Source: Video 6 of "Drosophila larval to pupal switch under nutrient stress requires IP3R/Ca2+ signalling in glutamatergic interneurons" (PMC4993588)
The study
The authors move third-instar Drosophila larvae from normal food to a protein-deprived diet (sucrose and agar only) and ask which neurons and signals influence whether the larvae form pupae. They use genetics, calcium imaging, optogenetics and peptide imaging in dissected larval brains.

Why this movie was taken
It is part of a test of how brain peptidergic cells behave when carbamylcholine (CCh), an agonist of muscarinic acetylcholine receptors, is added. The brain is from a control larva kept on the protein-deprived diet, dissected live into saline. The cells filmed are medial neurosecretory cells (mNSCs). According to the text, peptidergic cells express ANF::GFP, a rat peptide fused to GFP, through dimm-LexA; its fluorescence reports the tagged peptide held in the cells. Intensity appears to be shown in false colour (blue low, red to white high; no key is given). Single confocal plane, 20x objective, one image about every 4 s; clock in seconds printed at top left, 0 to 940 s. A green flash marks CCh addition (50 µM in the text). One panel; no scale bar.

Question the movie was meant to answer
Does the ANF::GFP signal in these cells change after CCh is added, and if so how, when and in which cells?

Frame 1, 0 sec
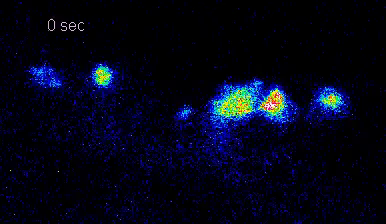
These are medial neurosecretory cells, peptide-making neurons of the larval brain that include, from other work, the insulin-producing cells. In such cells the transcription factor Dimm promotes a large secretory capacity: peptides are packed into dense-core vesicles in the cell body, sent down axons toward neurohemal sites such as the ring gland, and released when calcium rises. ANF::GFP enters the same vesicles, so its signal reports stored cargo, not electrical activity or calcium.

CCh will test whether muscarinic input changes that store. Fly A- and C-type muscarinic receptors couple to Gq and the B type to Gi/o [PMC6733798], and the relevant receptors may sit upstream: glutamatergic interneurons of the ventral ganglion need muscarinic input and drive peptide release from these cells [PMC6246885]. Release should lower the cell-body signal, though release at distant terminals could leave it little changed. Bleaching or focus drift could also dim it, so the pre-drug trend matters.

No flash has appeared, so this is the resting state. The cell bodies form a loose row and hold unequal amounts in this plane: a cluster of two adjoining bodies, the larger perhaps more than one cell, carries the most; an isolated cell on either side is intermediate; a small profile beside the cluster and a patchy outermost one are faint. These differences may reflect true loading or merely how each cell is sectioned. A faint haze trails from the base of the larger body, probably the start of its axon bundle; no terminal is identified.

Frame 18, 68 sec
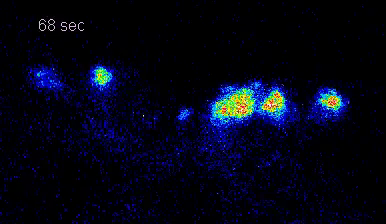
The neurosecretory cells are holding their peptide store, with no sign yet of a shared release. No flash has marked CCh addition, so this stretch serves as the baseline. Every cell body seen at the start still carries ANF::GFP, and the shifts run in opposite directions. The smaller, most heavily loaded body of the central cluster gradually loses its peak, and the patchy outermost profile fades by a similar fraction, roughly 15%. The larger cluster body and the isolated cell beyond the smaller body rise by about as much. The other isolated cell and the small profile beside the cluster fade only slightly.

Discharge or bleaching should mainly lower the signal, and new synthesis is unlikely to refill cells noticeably within a minute. A slight tilt or settling of the brain through the single focal plane probably explains the mixed pattern, although a little spontaneous release from the dimming cells cannot be excluded. The larger body now shows two signal-rich zones, modestly supporting the idea that it is two cells. A CCh effect will have to exceed this drift.

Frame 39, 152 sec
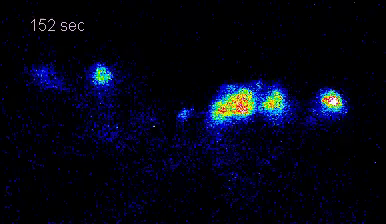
The neurosecretory cells still show no common discharge, and CCh has not yet been added, so this is continued baseline. Their peptide signals keep diverging gradually. The isolated cell beyond the smaller cluster body climbs until its core reaches the top of the display scale, while that smaller body keeps losing its peak. The larger body holds its store in both zones. The patchy outermost profile fades by about a fifth, as steeply as the smaller cluster body, and the isolated cell next to it and the small profile beside the cluster fade by about half as much.

Bleaching could contribute to the fading but cannot explain the rising cell, and synthesis and packaging of new ANF::GFP are probably too slow to do so. Slow movement through the focal plane remains the likeliest cause. Since a dimming body lies between a steady one and a rising one, simple tilt would fit only if the cells sit at different depths. Slow spontaneous release from the dimming cells remains possible. Any later CCh effect must break these existing trends, since some cells are already losing signal.

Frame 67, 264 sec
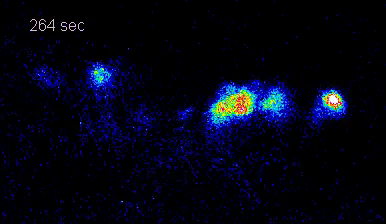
The neurosecretory cells still show no shared, abrupt discharge of peptide, and CCh has not yet been added, so their slow, cell-by-cell drift is baseline behaviour. The smaller cluster body loses about another quarter of its ANF::GFP signal and nearly all of its strong core. The patchy outermost profile fades as much, the small profile beside the cluster by about a fifth, and the isolated cell nearest the patchy one by about a tenth. The larger body keeps its store in both zones, while the isolated cell beyond the smaller body rises a little further, its core now broadly at the display ceiling.

Fresh structures are also entering the section: a faint new profile strengthens between the isolated cell at the far end and the small one, and the saturated cell shows a tapering extension from its base, probably the start of its axon. Cells do not build these in minutes, so slow movement through the focal plane is now the best-supported cause of the drift. Bleaching or low-rate spontaneous release may add to the fading. The larger body is now the steadiest reference for a CCh response; in the saturated cell, a modest loss could be hidden.

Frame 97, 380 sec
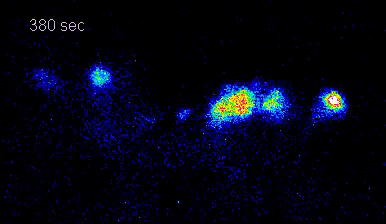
The neurosecretory cells receive CCh in this interval, the flash falling between 300 and 304 s, and they do not answer with any prompt discharge. Each cell's ANF::GFP level just after the flash matches its level just before it within ordinary flicker. The earlier drift had already levelled off by about 260 to 280 s, before the drug. By the end of the interval the smaller cluster body and the two faint profiles have regained roughly 10 to 15%, the larger body and the isolated cell nearest the patchy profile are unchanged, and the isolated cell beyond the smaller body stays at the display ceiling with perhaps a trace less signal.

The plateau fits a brain coming to rest in the focal plane, and the small recovery in cells that had been fading is more easily a slight shift back than refilling. CCh therefore produces no visible loss of stored peptide from these cell bodies in its first 80 s. If the drug acts through ventral ganglion interneurons, or if release is slow or at terminals, a loss could be delayed or unseen here. The level around 250 to 300 s is now the reference, flat enough that a later decline can be judged against it.

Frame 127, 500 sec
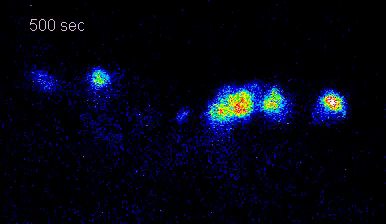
The neurosecretory cells hold their peptide for more than two minutes in CCh, and then the two most heavily loaded bodies begin a slow decline at about 440 s, some 140 s after the drug. The isolated cell beyond the smaller cluster body shows it best: the part of its core at the display ceiling shrinks in the second half of the interval. The larger cluster body turns down from its own slight peak at the same time, losing about 5% by 500 s. The smaller body and the patchy outermost profile do the opposite, each regaining roughly 15% of its ANF::GFP signal over the interval, while the other isolated cell is nearly steady.

The delay allows a slow muscarinic response, but it is not a tight one: in another brain of this study, ventral ganglion neurons raise calcium within about 10 s of CCh and peak near 30 s. Each of these cells is also retracing its pre-drug trend, which fits the brain shifting back through the focal plane and argues that the smaller body had not emptied by release. Slow release from the two declining bodies remains possible, as does some bleaching.

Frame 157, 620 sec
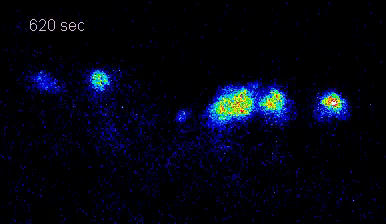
The neurosecretory cells, now up to about 320 s into CCh, show no abrupt or shared discharge, but the two most loaded bodies go on losing ANF::GFP. The larger cluster body and the isolated cell beyond the smaller body each drop roughly a further 12%, the first softening into a more even, intermediate signal, the second keeping less of its core at the display ceiling. The smaller body holds, the patchy outermost profile gains a little, and the remaining cells barely change.

A decline confined to the fullest stores could be slow, cell-specific release under muscarinic drive. However, every body that gained before the drug has fallen since it, and those that faded before it have held or recovered. That mirror image is what a brain drifting back through one focal plane would give, and the tapering base of the isolated cell is leaving the section at the same time. The larger body is only about back to its level at the start. Drift therefore explains this stretch at least as well as release, and bleaching alone cannot, because some cells have gained. The larger body is a less reliable reference than I suggested earlier.

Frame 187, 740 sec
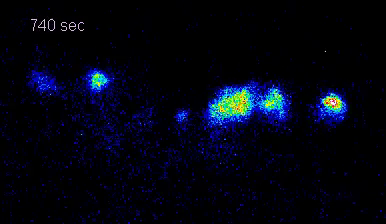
The neurosecretory cells now lose peptide signal together for the first time, though slowly and without any abrupt discharge. All six bodies measured fall between 320 and 440 s after CCh: the smaller cluster body most, by roughly 17%, wiping out its earlier gain, and the others by about 4 to 8%. The larger body fades a little more, and the isolated cell beyond the smaller one also declines slightly as a whole, although its dense core still flickers at the display ceiling. The faint fibres below the cluster, probably axons, weaken too.

A common fall is what muscarinic release would look like, and it differs from the opposing trends seen before. Yet it is gradual, begins minutes after the drug and is very uneven, largest in the body that drifted most before CCh. Bleaching would also lower every cell, although at constant imaging it should have been running throughout, with drift perhaps masking it in some. Slow release, bleaching and drift therefore overlap here. The cell bodies have kept most of their store, so a rapid, wholesale emptying is excluded.

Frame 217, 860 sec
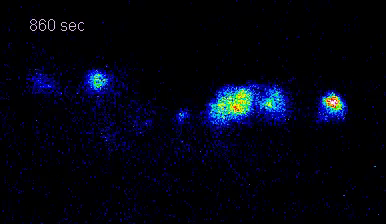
The neurosecretory cells continue their slow, shared loss of ANF::GFP, between about 440 and 560 s after CCh, and still keep most of their store. The smaller cluster body dims most, losing about a fifth, its core thinning to a few loaded spots; the patchy outermost profile loses nearly as much. The larger body, the small profile and the isolated cell nearest the patchy one each slip by about 5 or 6%. The isolated cell beyond the smaller body slips by about 3%, with its core at the display ceiling, where a modest loss would be hidden.

A decline in the same direction in every cell is compatible with slow peptide release under CCh. The cells that lose most are, however, the same ones that faded most before the drug, so focal drift is probably still shaping the differences, and bleaching could supply part of the common fall. The larger body's decline has slowed, which argues against an accelerating discharge. Muscarinic stimulation has not visibly emptied these cell bodies; release from terminals elsewhere is untested.

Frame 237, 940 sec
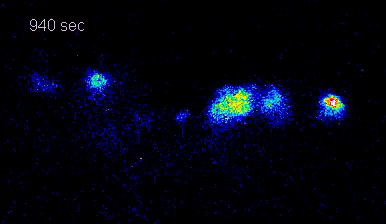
The neurosecretory cells end the recording, some 640 s after CCh, with most of their ANF::GFP store still in their cell bodies and no late discharge. The slow fading goes on at a lower rate: the smaller cluster body loses about another tenth, the patchy and small profiles slightly less, and the larger body and the isolated cell beyond the pair change by about 1%, no more than flicker, that isolated cell's core staying at the display ceiling.

Against their level just before CCh, every cell body is now lower: the larger and smaller cluster bodies and the saturated cell by roughly a quarter, the others by about a tenth. So the signal does decline in CCh, late and gradually. The decline cannot be credited to muscarinic release with confidence, because before the drug the smaller body had already lost almost half its signal and the isolated cell beyond it had gained over 40%. Shifts of the focal plane thus match or exceed the later loss, and bleaching adds to it. CCh caused no large, synchronous emptying; slow release, or release from unseen terminals, remains open.

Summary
Medial neurosecretory cells package peptide into dense-core vesicles in the cell body, send it down axons and release it when calcium rises. ANF::GFP reports this stored cargo. Before CCh, from 0 to about 260 s, the cells diverge: the smaller cluster body loses almost half its signal and the faint profiles and the isolated cell at their end fade, while the larger cluster body and the isolated cell beyond the smaller one gain. The levels are flat by about 280 s. CCh is added between 300 and 304 s, and nothing changes abruptly. From about 440 s the larger body and the isolated cell beyond the pair decline, while the smaller body and the patchy outermost profile recover somewhat until about 600 s. After 620 s every cell fades, the smaller body most, the far isolated cell least. All keep most of their store at 940 s. Opposing, partly reversed changes fit focal drift; the late common fall may be slow release, bleaching or both.

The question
The signal does decline after CCh, but slowly and with a delay. There is no step at 300 to 304 s and no clear loss in the next two minutes. The two most loaded bodies turn down at about 440 s, some 140 s after the drug; the other cells join after roughly 560 to 620 s. By 940 s the larger and smaller cluster bodies and the isolated cell beyond them are about a quarter below their level just before CCh, and the others about a tenth (approximate, read from a false-colour scale). Falling ANF::GFP in these cells is taken as release in related work, where ventral ganglion interneurons drive it [PMC6246885], so the direction fits muscarinic release. This movie alone does not prove it: the pre-drug changes were as large or larger, and no vehicle control is shown. Comparing 0, 288, 440, 620 and 940 s argues against rapid emptying, not against slow or terminal release.

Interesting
Between CCh and 620 s, cells that had risen before the drug fell and those that had faded held or recovered, almost a mirror image; only after 620 s did all fall together. I read the first phase as the focal plane shifting back (moderate to high confidence) and the second as shared loss from release or bleaching (low confidence in which). Z-stacks with a stable second fluorophore in the same cells, and a vehicle control, would separate these.

The isolated cell beyond the cluster ends with its densest signal in a compact core set toward one side of a dimmer body. Cargo may be concentrated near the Golgi, or the plane may simply cut the cell unevenly (low confidence). Golgi and nuclear markers at higher magnification would test this.

The cells carry very unequal signal from the start, which could mean different peptide identities, driver strength or secretory history under protein deprivation (low confidence, because depth confounds it). Whole-cell volume measurements with peptide antibodies, such as anti-Dilp2, in fed and deprived larvae would show whether loading follows cell type or diet.

